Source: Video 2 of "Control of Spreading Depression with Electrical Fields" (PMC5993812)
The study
The authors trigger spreading depression (SD), a slow travelling wave of neuronal depolarization, in coronal occipital neocortex slices from male Sprague-Dawley rats aged P16 to P21, and test what DC fields applied across the cortical depth do to it.

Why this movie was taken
It compares a control trial without field (top, labelled "Control SD Trial") with a trial under a surface-negative field (bottom), the polarity defined as depolarizing apical dendrites. The inset plots the field in mV/mm against a running clock, which fits seconds (about 0 to 86); the related figure used 116 mV/mm. SD is evoked by a brief 3 M KCl injection from the upper pipette, in layer II/III; the second pipette, deeper near the bottom of cortex, is for voltage measurement. There is no dye: this is the intrinsic optical signal, transmitted near-infrared light (757 nm), whose changes during SD mainly reflect cell swelling. Playback is 3x. No scale bar; the full camera field is about 5.2 mm wide, but any cropping is not stated.

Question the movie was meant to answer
Does a surface-negative field change where and how fast the wave travels through the cortex, compared with control?

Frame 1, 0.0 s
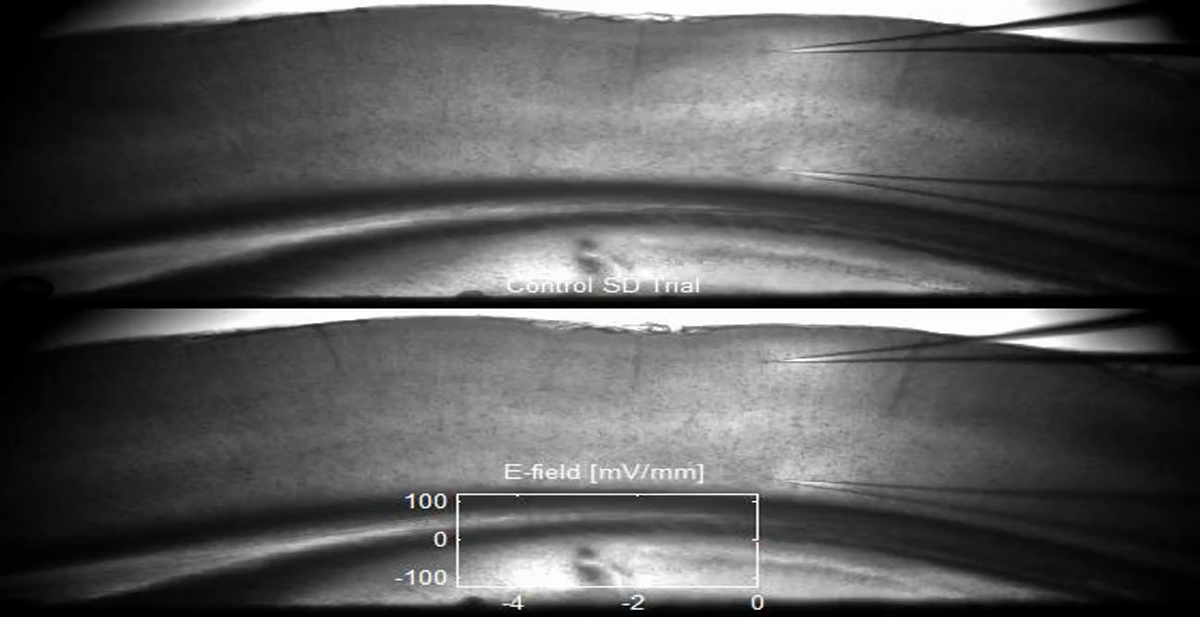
The tissue is a slab of juvenile rat occipital cortex, apparently the same slice in both trials, since the torn pia and deep landmarks match. It runs from the pial surface down through the grey matter to a dark curved band, probably white matter whose myelin scatters the near-infrared light. Pyramidal neurons here typically send apical dendrites toward the pia. Neurons and glia normally keep extracellular K+ low through Na+/K+-ATPase pumping and astrocytic uptake. A KCl pulse from the layer II/III pipette should overwhelm that clearance locally. Neurons would then depolarize, release more K+ and glutamate and recruit their neighbours, while ions and water enter the cells. The swelling changes light transmission, so the front can be followed without dye, at a few millimetres per minute in other work.

The surface-negative field should depolarize apical dendrites and oppositely polarize the deeper, somatic end of the same cells. The comparison asks whether that bias changes the wave's depth and speed.

For now both cortices look to be at rest. Neither shows a front spreading from the injection tip, and the patchy brightness, present in both, fits layering and uneven illumination. The field plot is still empty with its clock at 0, so this is the pre-wave baseline.

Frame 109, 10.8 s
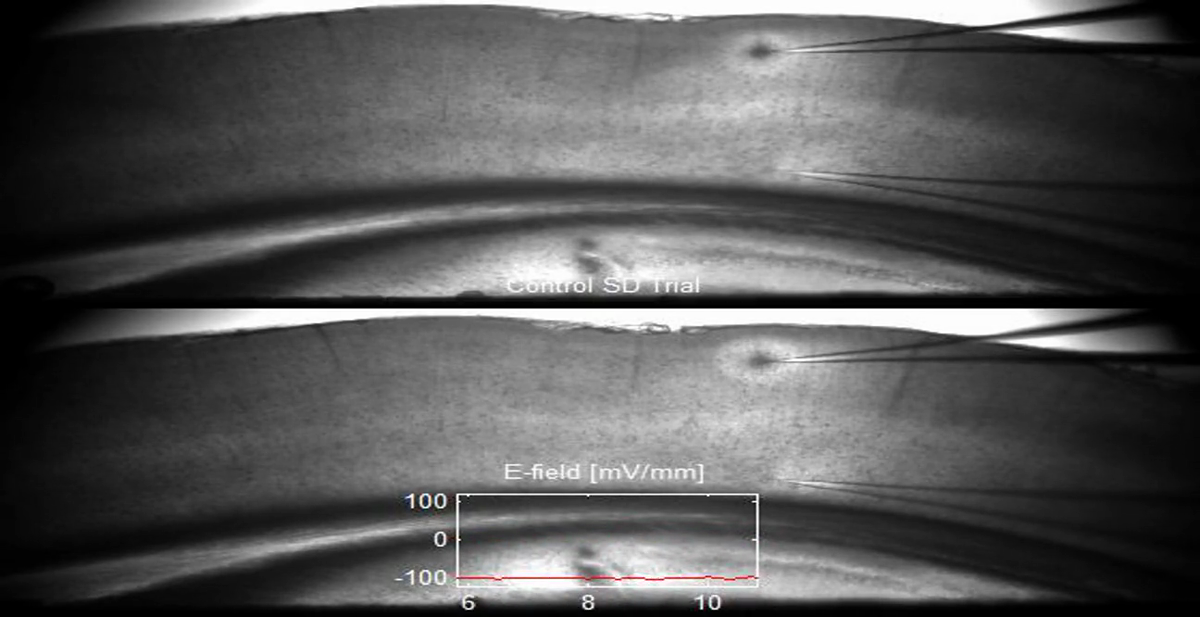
The KCl pulse has hit the upper layers in both trials, and cells around the tip are now swelling. A dark core appears at the pipette by about 4 s, and a bright halo surrounds it from about 7 s. The halo probably marks neurons and glia taking up water with Na+ and Cl- as they depolarize, which reduces light scattering. The dark core is harder to read: 3 M KCl may shrink cells osmotically, or extreme depolarization may bead dendrites and scatter more light.

The field steps to about -100 mV/mm near 4.3 s, just after the core first appears. Until then the two cores darken almost equally, so the injections started alike. The field-trial halo then forms about 0.7 s earlier and is slightly wider by 10.8 s (about 0.36 against 0.31 mm if the panel spans 5.2 mm), as expected if depolarized apical dendrites need less extra K+ to ignite. Its core also ends up darker, so a larger total KCl dose remains possible. Such short spread could still be K+ diffusion rather than self-sustaining SD. Cortex away from the tip looks unchanged, so the field alone has triggered no visible wave.

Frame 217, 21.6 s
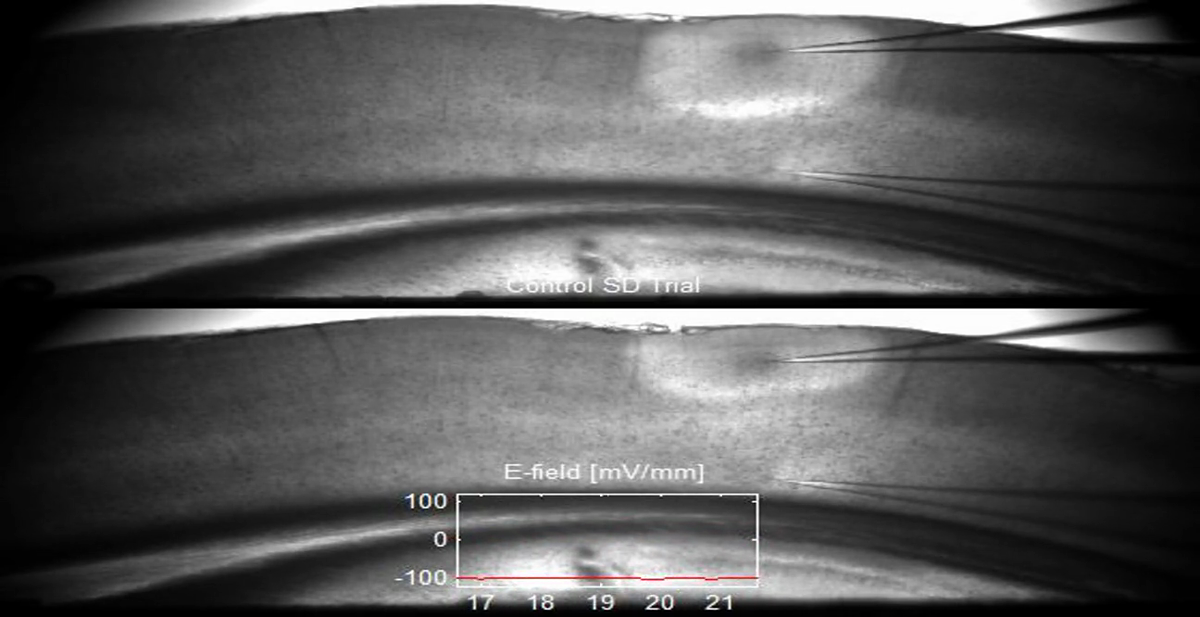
Both cortices now sustain a travelling SD wave. The swelling front advances sideways at about 2.3 mm/min in both directions at first, and at about 2.6 mm/min away from the pipettes by now (if the panel spans the full 5.2 mm field). K+ diffusing from one pulse should slow down, so depolarizing cells are probably releasing enough K+ and glutamate to ignite their neighbours.

The trials now differ in depth. Control SD descends to about three-fifths of cortex, and its deep edge looks especially bright from about 19.8 s, partly because it is crossing a layer that was already paler at rest. Under the field, SD reaches the pia but stays in about the upper two-fifths, forming a flattened front. A smaller KCl dose fits poorly, since this wave started wider. More likely, depolarized apical dendrites favour superficial spread, while oppositely polarized deeper somata and basal dendrites resist recruitment.

Sideways, the field wave leads by about 1 s away from the pipettes but shows no clear speed advantage. In control, tissue just around the tip has already turned darker than before the wave, so more than subsiding swelling is involved, perhaps dendritic beading.

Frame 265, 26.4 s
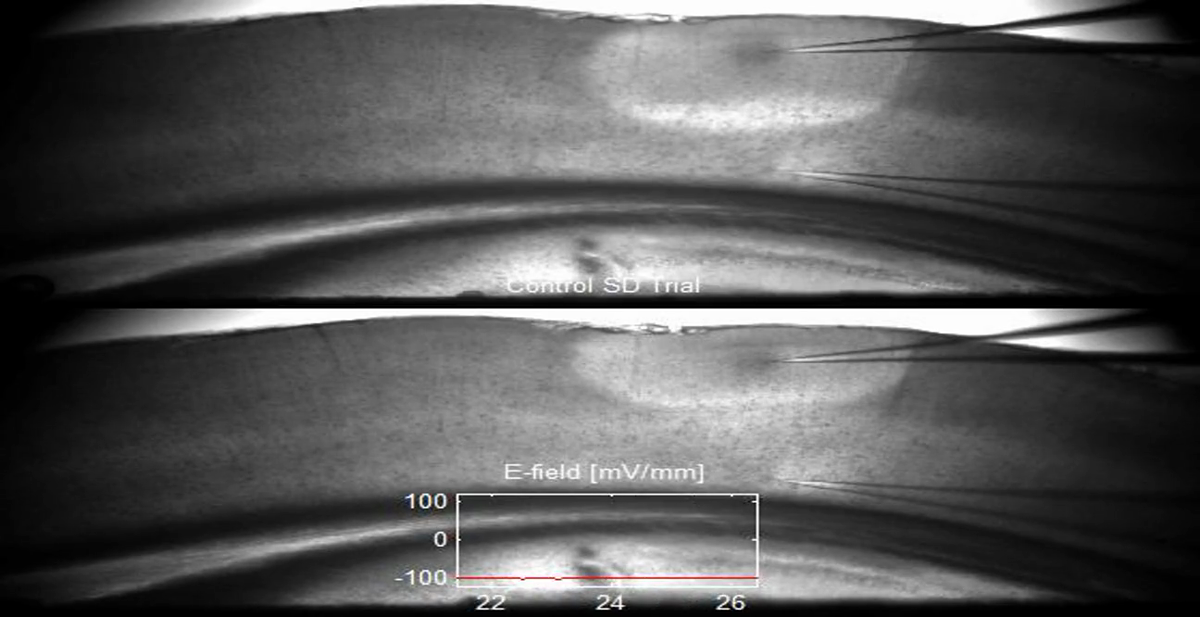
Both SD waves keep recruiting fresh cortex, now more along the layers than across them. On the side away from the pipettes, each swelling front advances about 0.24 mm in 4.8 s (assuming the full camera field), or 3 mm/min, against about 2.3 mm/min on the pipette side. The waves were symmetric at first, so the faster side is speeding up. Because both trials share this asymmetry, it probably reflects the tissue more than the field.

Control SD has crept to about 70% of cortical depth. Its bright deep band moves down with the descending rim and strengthens, from about a 24% to a 32% brightening, so it is a passing front entering a layer whose cells swell strongly or were already transparent. The field wave also deepens, to about half of cortex, so deeper neurons are resisting recruitment rather than blocking it outright. Its rim brightens by about 24%, much as control's did at similar depths, so it probably lacks the intense band because it has not entered that layer.

The field wave's lead of about 1 s away from the pipettes is not growing. On the pipette side it has lost its early lead and control is now slightly ahead. Cells near the deep voltage pipette show no visible swelling in either trial.

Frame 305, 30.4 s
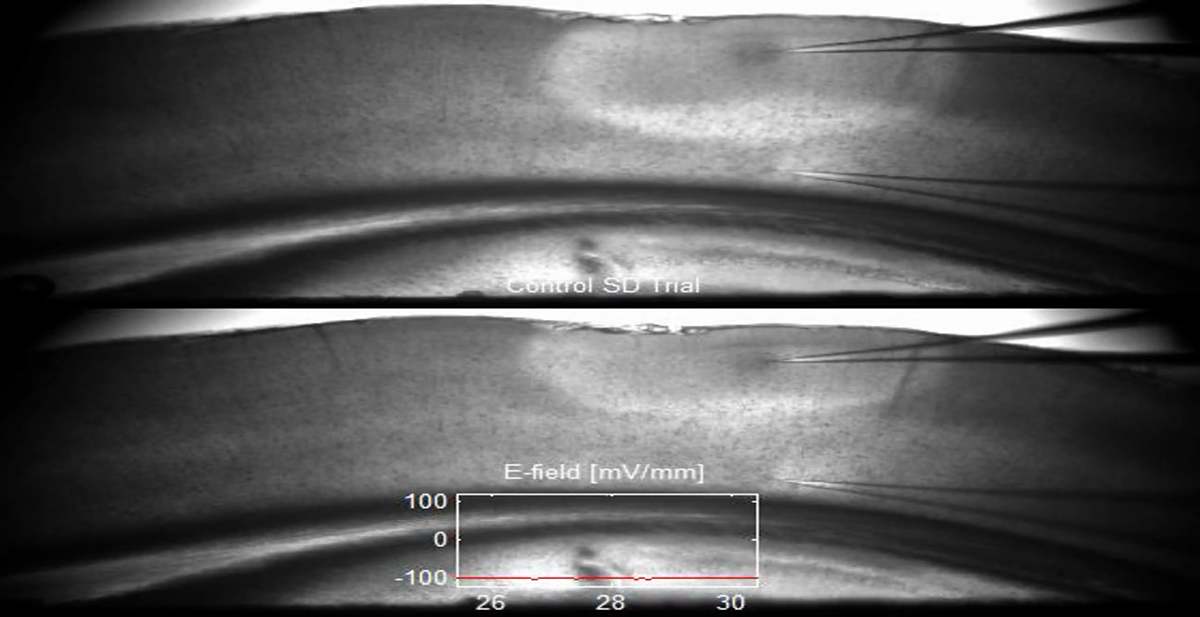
Both SD waves keep igniting cortex along the layers. On the side away from the pipettes, each front advances about 0.21 mm in 4 s (assuming the full camera field). The field wave keeps its lead of about 1 s without widening it, so apical depolarization still shows no convincing speed gain.

On the pipette side both waves advance about 0.15 mm. The field wave passes an oblique dark line, perhaps a vessel or tissue crease: pale, swollen tissue lies just beyond it by 28.4 s and spreads by 30.4 s, 1 to 2 s after control. The line is therefore not a lasting barrier, and even this shallow front drives enough K+ and glutamate across or around it.

Control SD deepens slightly to nearly four-fifths of cortex, while the field wave remains near half. Control's deep band broadens, and darker tissue expands behind both rims. In the upper layers around both tips, transmission has now fallen below its pre-wave level, further in control. Subsiding swelling alone would only return it to baseline, so extra scattering is likely; after SD-like waves in other slices such a fall has been attributed to dendritic beading (PMC5736969). It does not show that the neurons have repolarized.

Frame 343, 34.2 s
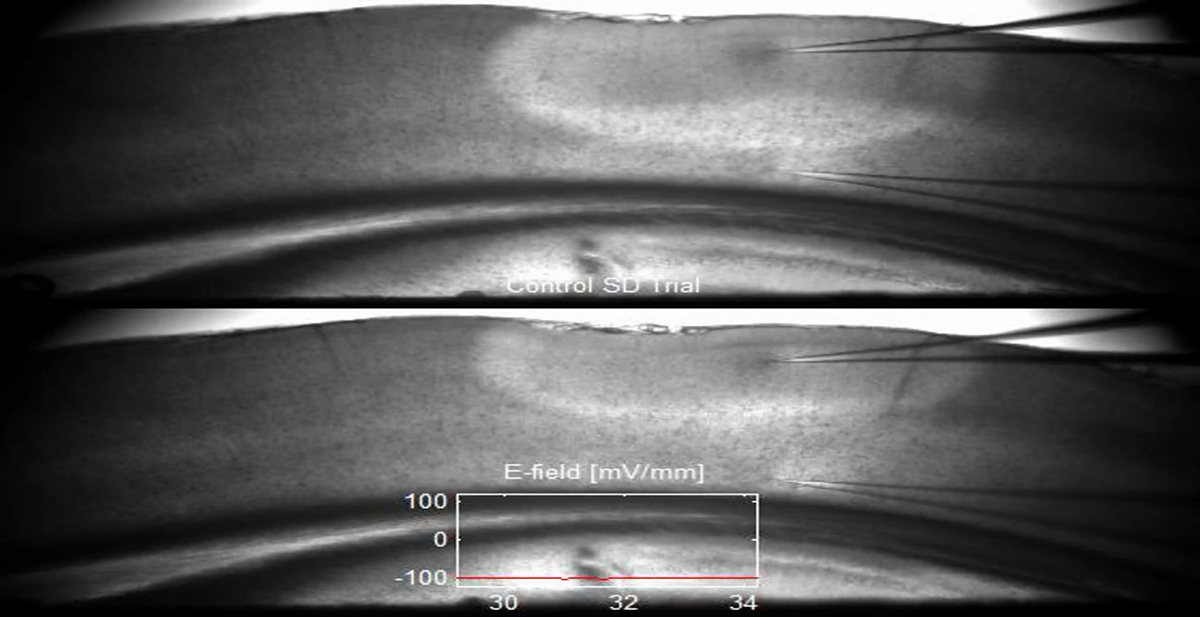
Both SD waves are still regenerating as they move along the layers. Away from the pipettes, each front recruits another 0.2 to 0.25 mm of cortex (assuming the full camera field). The field wave's lead stays near 1 s, neither growing nor shrinking, so apical depolarization seems to have helped ignition more than sustained lateral speed.

On the pipette side the field wave's pale, swollen rim now stands clearly beyond the oblique dark line, but control leads there by about 0.07 mm.

Depth remains the firm difference. Control's bright deep band spreads sideways and its lower edge creeps toward the voltage pipette, past four-fifths of cortex. Field SD reaches only about 55% of depth, and its descending rim slows and weakens, from about 23% to 19% brightening. The wave is therefore running out of drive at that level rather than meeting a sharp wall, consistent with oppositely polarized deep somata and basal dendrites resisting recruitment. Behind both fronts, a greyer zone extends sideways, so swelling-related brightening peaks briefly at each site and is then offset or declines.

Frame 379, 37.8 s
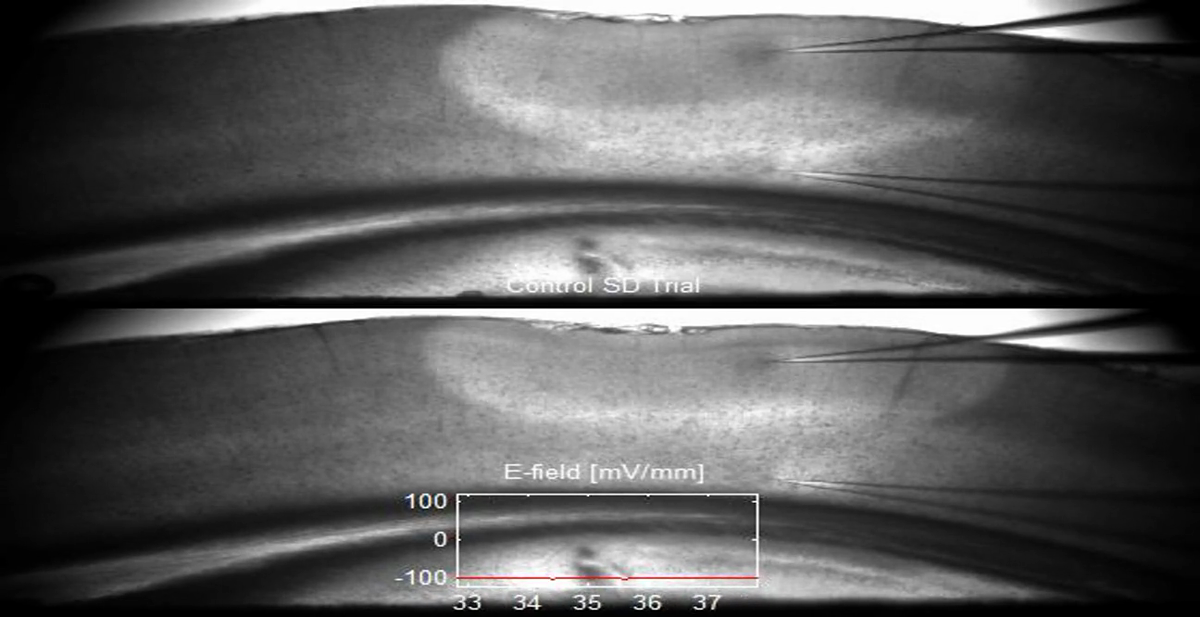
Both SD waves keep igniting fresh cortex. Away from the pipettes, each swelling front advances about 0.2 mm in 3.6 s (assuming the full camera field), or roughly 3.5 mm/min, so both waves have sped up on this side since 21.6 s. On the pipette side they hold near 2.3 mm/min. The field wave keeps its lead of about 1 s away from the pipettes, while on the pipette side control leads by about 0.1 mm.

In control, the leading edge slants backward with depth: cells about a third of the way down ignite first, and cells near the bottom of cortex follow roughly 10 s later. Superficial cortex therefore probably sets the pace even without a field, as in rat visual cortex in vivo (PMC5742611), which could explain why holding SD shallow barely changes its lateral speed. Under the field the leading cells lie shallower still, about a fifth to a quarter of the way down.

Control's deep swollen band lengthens along the layers and nears the voltage pipette, while field SD stays a little past half depth. Above the control band, upper layers turn grey as the band stays bright, suggesting a layer difference in dendritic beading or recovery.

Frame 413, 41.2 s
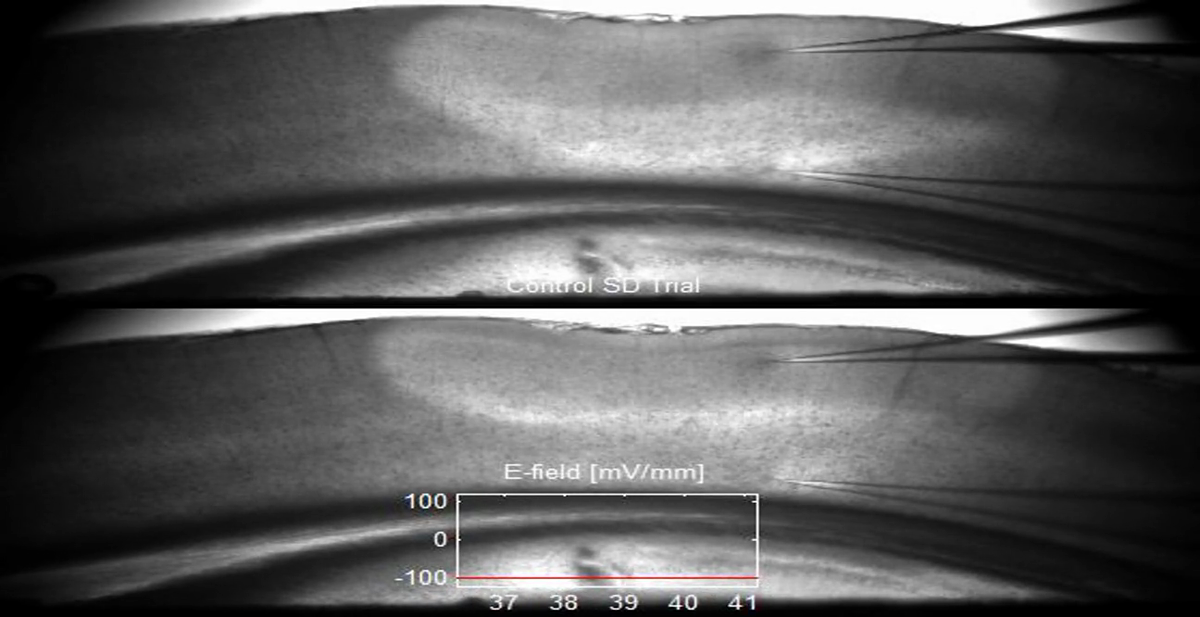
Each SD wave keeps igniting fresh cortex at almost the same lateral speed. Away from the pipettes, both fronts gain about 0.21 mm in 3.4 s (assuming the full camera field), near 3.8 mm/min, so the field wave's lead of about 1 s is unchanged. On the pipette side both move at little more than half that speed, and control is about 0.1 mm ahead. The field still shows no clear gain in lateral speed.

In control, the swelling has now reached cells around the voltage pipette tip, so SD spans nearly all of the cortex there, almost to the white matter. Its slanted edge keeps roughly the same angle as it moves, so deep cells advance along with the upper layers but ignite about 10 s later. This fits superficial cortex leading and recruiting the depths behind it.

Under the field, the pale lower rim lengthens along the layers. Near the pipettes it has almost stopped descending, at a little over half depth, and has faded; farther from them the wave reaches about 60%. Cells at the deep pipette show no swelling. The deeper cells therefore remain largely unrecruited despite prolonged exposure to the wave above, probably because their somatic end is held hyperpolarized.

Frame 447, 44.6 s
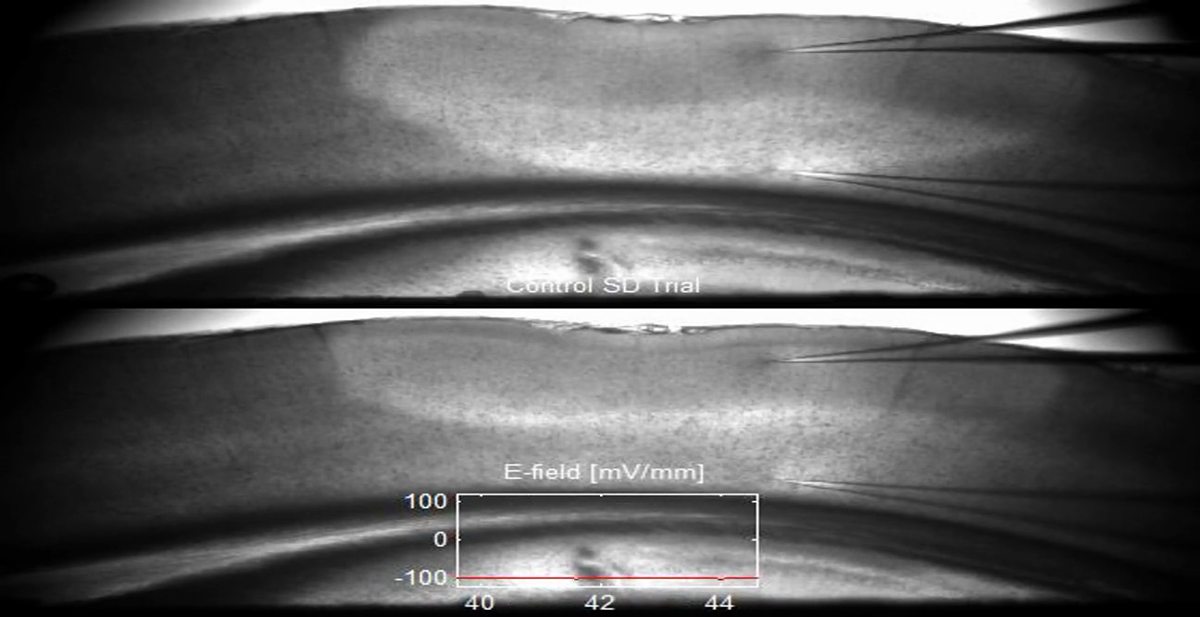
Both SD waves keep recruiting cortex at matched lateral speed. Away from the pipettes, each front gains about 0.22 mm in 3.4 s (assuming the full camera field), near 3.9 mm/min, so the field wave keeps its lead of about 1 s without adding to it. On the pipette side control stays ahead.

The fronts differ in shape. In control, cells about a third of the way down lead and those next to the pia trail by 2 s or more. Under the field the leading cells are shallower and the most superficial ones trail by less than 1 s. The field edge has just reached another oblique dark line, perhaps a vessel or crease, but it was already this flat for several seconds before meeting it. Depolarized apical tufts are therefore the likelier explanation.

In control, deep cells keep following the slanted front, lengthening the swollen band along the white matter. Under the field, the pale lower rim extends sideways, a little past half depth near the pipettes and about 60 to 65% of depth farther away. Deep neurons are thus still resisting recruitment, as expected if their somata are held hyperpolarized.

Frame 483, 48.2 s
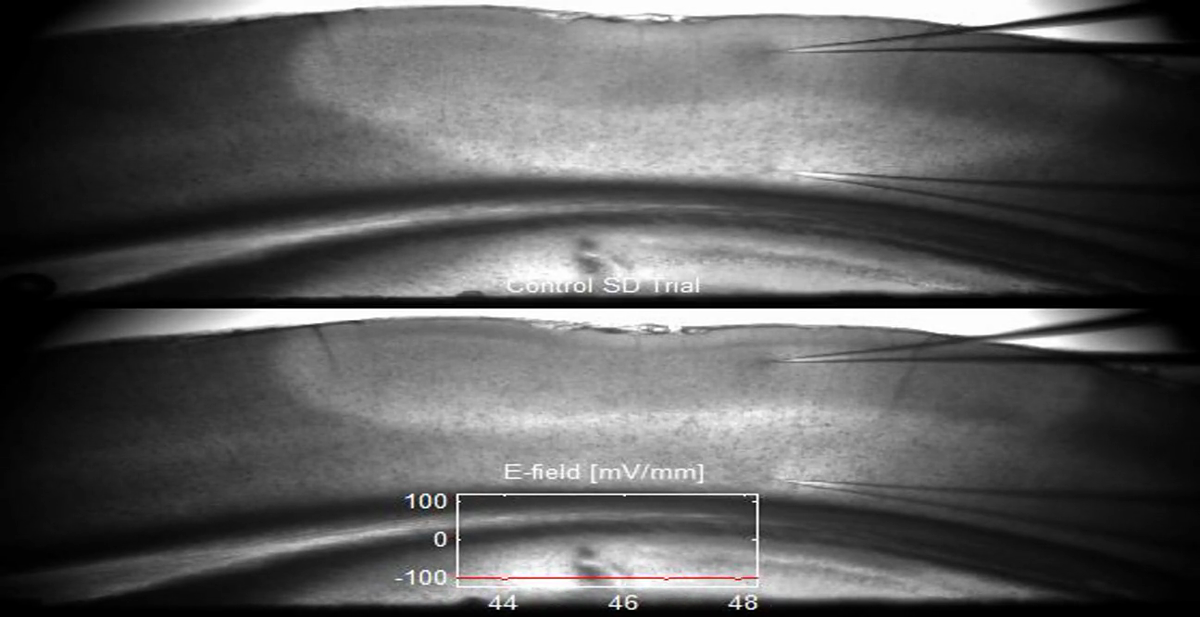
Both SD waves keep recruiting resting cortex at matched speed. Away from the pipettes each swelling front gains about 0.24 mm in 3.6 s (assuming the full camera field), near 4 mm/min, the fastest stretch so far. On the pipette side both advance at about half that pace, with control ahead.

The field wave crosses the second oblique dark line by about 45 s and control about 1 s later, neither slowing obviously, so enough K+ and glutamate probably pass around or across it to ignite the next cells. Beyond the line the field front is rounder, with cells next to the pia trailing by 2 s or more, so the line or local tissue also shapes the edge. The leading cells nevertheless remain shallower under the field than in control, which still fits depolarized apical tufts.

In control, deep cells follow the slanted front, while the swollen band behind it dulls slightly, perhaps as dendrites bead or swelling eases. Under the field, the pale lower rim lengthens, staying a little past half depth near the pipettes but nearer two-thirds where the wave has travelled farther, so deep neurons still resist recruitment.

